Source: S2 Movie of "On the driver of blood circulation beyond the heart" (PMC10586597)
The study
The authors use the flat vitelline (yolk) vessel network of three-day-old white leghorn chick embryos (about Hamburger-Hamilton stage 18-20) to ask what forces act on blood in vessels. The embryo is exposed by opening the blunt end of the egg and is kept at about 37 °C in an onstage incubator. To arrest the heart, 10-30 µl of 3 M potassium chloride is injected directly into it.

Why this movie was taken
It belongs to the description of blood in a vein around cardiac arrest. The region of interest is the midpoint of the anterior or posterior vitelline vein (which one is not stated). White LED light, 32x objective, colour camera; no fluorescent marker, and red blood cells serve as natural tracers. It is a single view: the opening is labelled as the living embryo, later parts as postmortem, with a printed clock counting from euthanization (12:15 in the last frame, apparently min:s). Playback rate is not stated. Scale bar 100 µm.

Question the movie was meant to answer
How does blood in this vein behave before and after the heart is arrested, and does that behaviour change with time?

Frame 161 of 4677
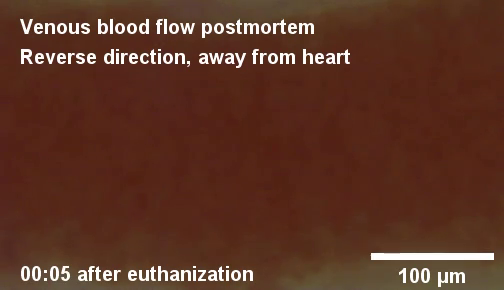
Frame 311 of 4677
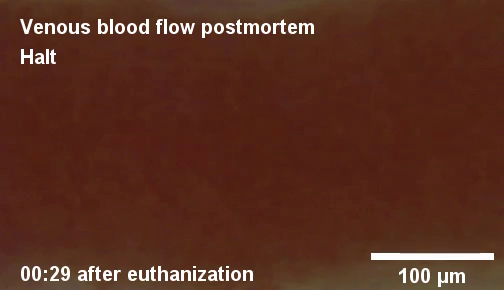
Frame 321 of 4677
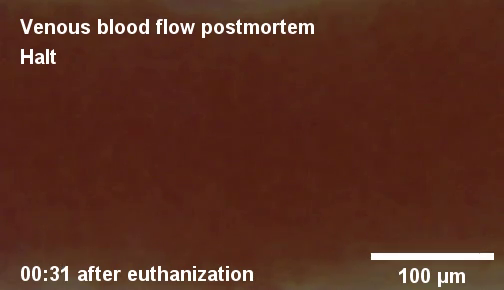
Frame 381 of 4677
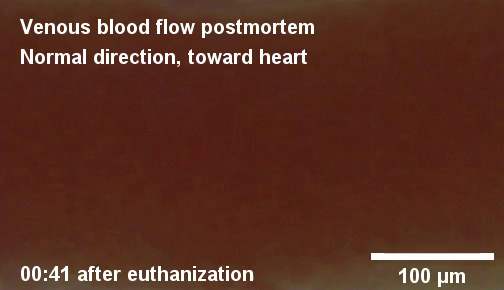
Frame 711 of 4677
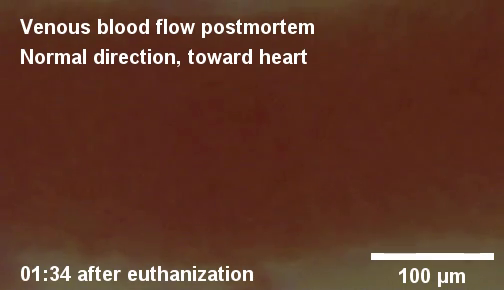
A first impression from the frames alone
Vein calibre and heartward flow change in opposite senses in the changing phases, pointing to pressure at the cardiac end, possibly including a leak at the needle puncture. Seen: the vein widens slightly while blood runs backward (about 190 to 195-200 µm), returns to about 190 µm and then narrows to about 100 µm as heartward flow develops, and widens again to about 115 µm as that flow dies. Inference: a push from upstream should fill this segment as flow rises and let it shrink as the store runs down. The opposite pairing fits an outlet pressure that rises, falls, then rises again. The heart contracting and relaxing could do this. So could something the notes did not consider: blood escaping through the hole made by the injection needle, then slowing as the site seals or fills. The plateau from about 339 to 586 s does not discriminate, and late widening could also come from wall relaxation.

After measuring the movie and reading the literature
Vein refills as flow dies; leak untested
In two films of chick embryos with stopped hearts, a yolk vein that had thinned filled up again with blood cells as flow toward the heart died away, which may be blood backing up behind the stopped heart; a leak through the needle hole could not be tested.

Tests that the idea needs are missing: no movie measures pressure, shows heart and vein together after arrest, or stops a heart without a puncture. What follows is seen in red-cell streams; the cause is inferred.

When the heart of a three-day chick embryo is stopped, blood in the yolk vein keeps moving. The first reader proposed that vein calibre and heartward flow change in opposite senses, pointing to pressure at the cardiac end and perhaps a leak at the needle hole.

The firmest finding is late refilling, in 2 of 2 vein movies. In S1 the stream widens from 90 to 152 µm while speed falls from 40 to 3 µm/s; in S2 it widens from 96 to 108 µm while speed falls from 31 to 3 µm/s (600-705 s). Cell content rises too. The S2 change is small and spans a brightness step.

The opening of S2 is one case. Backward flow peaks at 53 µm/s and ends at about 37 s. With a fixed threshold, the stream widens from 184-193 to 206-216 µm, growing with reverse speed (rho 0.84-0.93), as a filling vessel would. But part of this came before measured reversal, half-maximum widths do not show it, and darkening could exaggerate it. S1 shows no early widening, though its early speed was unmeasurable.

The opposite-sense rule is not general. At 265-340 s width and speed fall together (rho +0.92). From 430 to 600 s S2 slows from 83 to 46 µm/s without widening. Most narrowing falls at 120-260 s, where no speed could be read. A failing upstream supply is therefore needed as well.

My preferred account is storage, drainage, then damming at a non-beating heart: about 60% for the late damming, 45% for the whole sequence. In S1 darkening begins at the heart end at all four thresholds; in S2 the upstream end crossed first, so this sign holds in 1 of 2 movies. Cells packing at low speed inside an unchanged wall remains possible, because walls were not seen.

A leak has no pixel evidence either way. The authors excluded hearts that bled. Their reply to reviewers already says that the stopped heart makes blood accumulate in the veins and cuts off flow; the text reports reversal and shrinkage. In pigs, central venous pressure rises after arrest and changes for minutes. What is new is the measured width-speed history and the re-widening. Figures 1, 3, 4 and 5 were viewed; Figures 2 and 6-9, the second referee report and part of S1 File were not.

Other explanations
1. Leak at the puncture, later sealing (about 10%). No pixel evidence for or against: the heart is out of view. Methods say specimens with cardiac haemorrhage were excluded; a small or internal leak is not excluded.
2. Failing upstream supply plus wall recoil: likely contributes (about 75%). For: same-sense fall at 265-340 s, slowing without widening at 430-600 s. Cannot alone refill the vein.
3. Cause of the reversal (n = 1 movie): injected 10-30 µl pushing blood back, arterial-venous equalisation as in pigs, or cardiac contracture. Not separable; an injection push should also appear in S1, where no early widening was seen but speed was unmeasured.
4. Wall relaxation alone for late widening (about 15%): does not by itself explain added cell content. Walls were not seen.
5. Cell packing or sedimentation at low speed without a rise in pressure (about 20%): stream widens within an unchanged wall as flow fails. Not excluded, since stream is not wall.
6. Focus, exposure and movement: steps at about 60 and 650 s in S2 and about 605-680 s in S1. The S1 rise from 90 to about 140 µm by 570 s precedes its steps; the smaller S2 rise (12 µm) spans one and is weaker evidence.
7. The authors' surface-driven flow is a possible driver; not tested here.

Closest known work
PMC10586597 (source, opened): nearest. Same movies; brief reversal, shrinking stream and, in the reply to reviewers, accumulation in veins behind the stopped heart. Left as new: the time course of stream width against speed, and the late re-widening in 2 of 2 vein movies.
PMC12495131 (opened): pigs; central venous pressure rises at arrest (after fibrillation 11 to 15 mmHg at 30 s, 23 at 300 s, 16 at 600 s). Same: pressure at the venous outlet can change for minutes with the heart stopped. Differs: pressure not calibre, adult-type vessels with reflexes, no embryo.
PMC9128096 and PMC5018186 (abstract only): venous return and recoil, the general principle. PMC9047544 (abstract only): right atrial ligation in chick.
Searches gave no paper on vitelline calibre after arrest or on a needle leak.

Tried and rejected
Fixed colour threshold for the whole movie: fails when cells thin out. Half-maximum width early: background lost; it shows no clear early widening and is reported as evidence against. S1 columns 200-300: text fixed the width. First cross-correlation run: no output, replaced by FFT. Smoothed ridge at 5-35 s halved the reversal speed, replaced by raw peaks. Speeds at 120-260 s in S2 and before about 380 s in S1: near noise, not used. Wall detection: none resolved. Claim of heart-end-first refill in both movies: withdrawn, holds in 1 of 2. Claim that S1 ends darker than in life: withdrawn as evidence, since most of the excess follows brightness steps. One script failed on a key, repeated in a check.

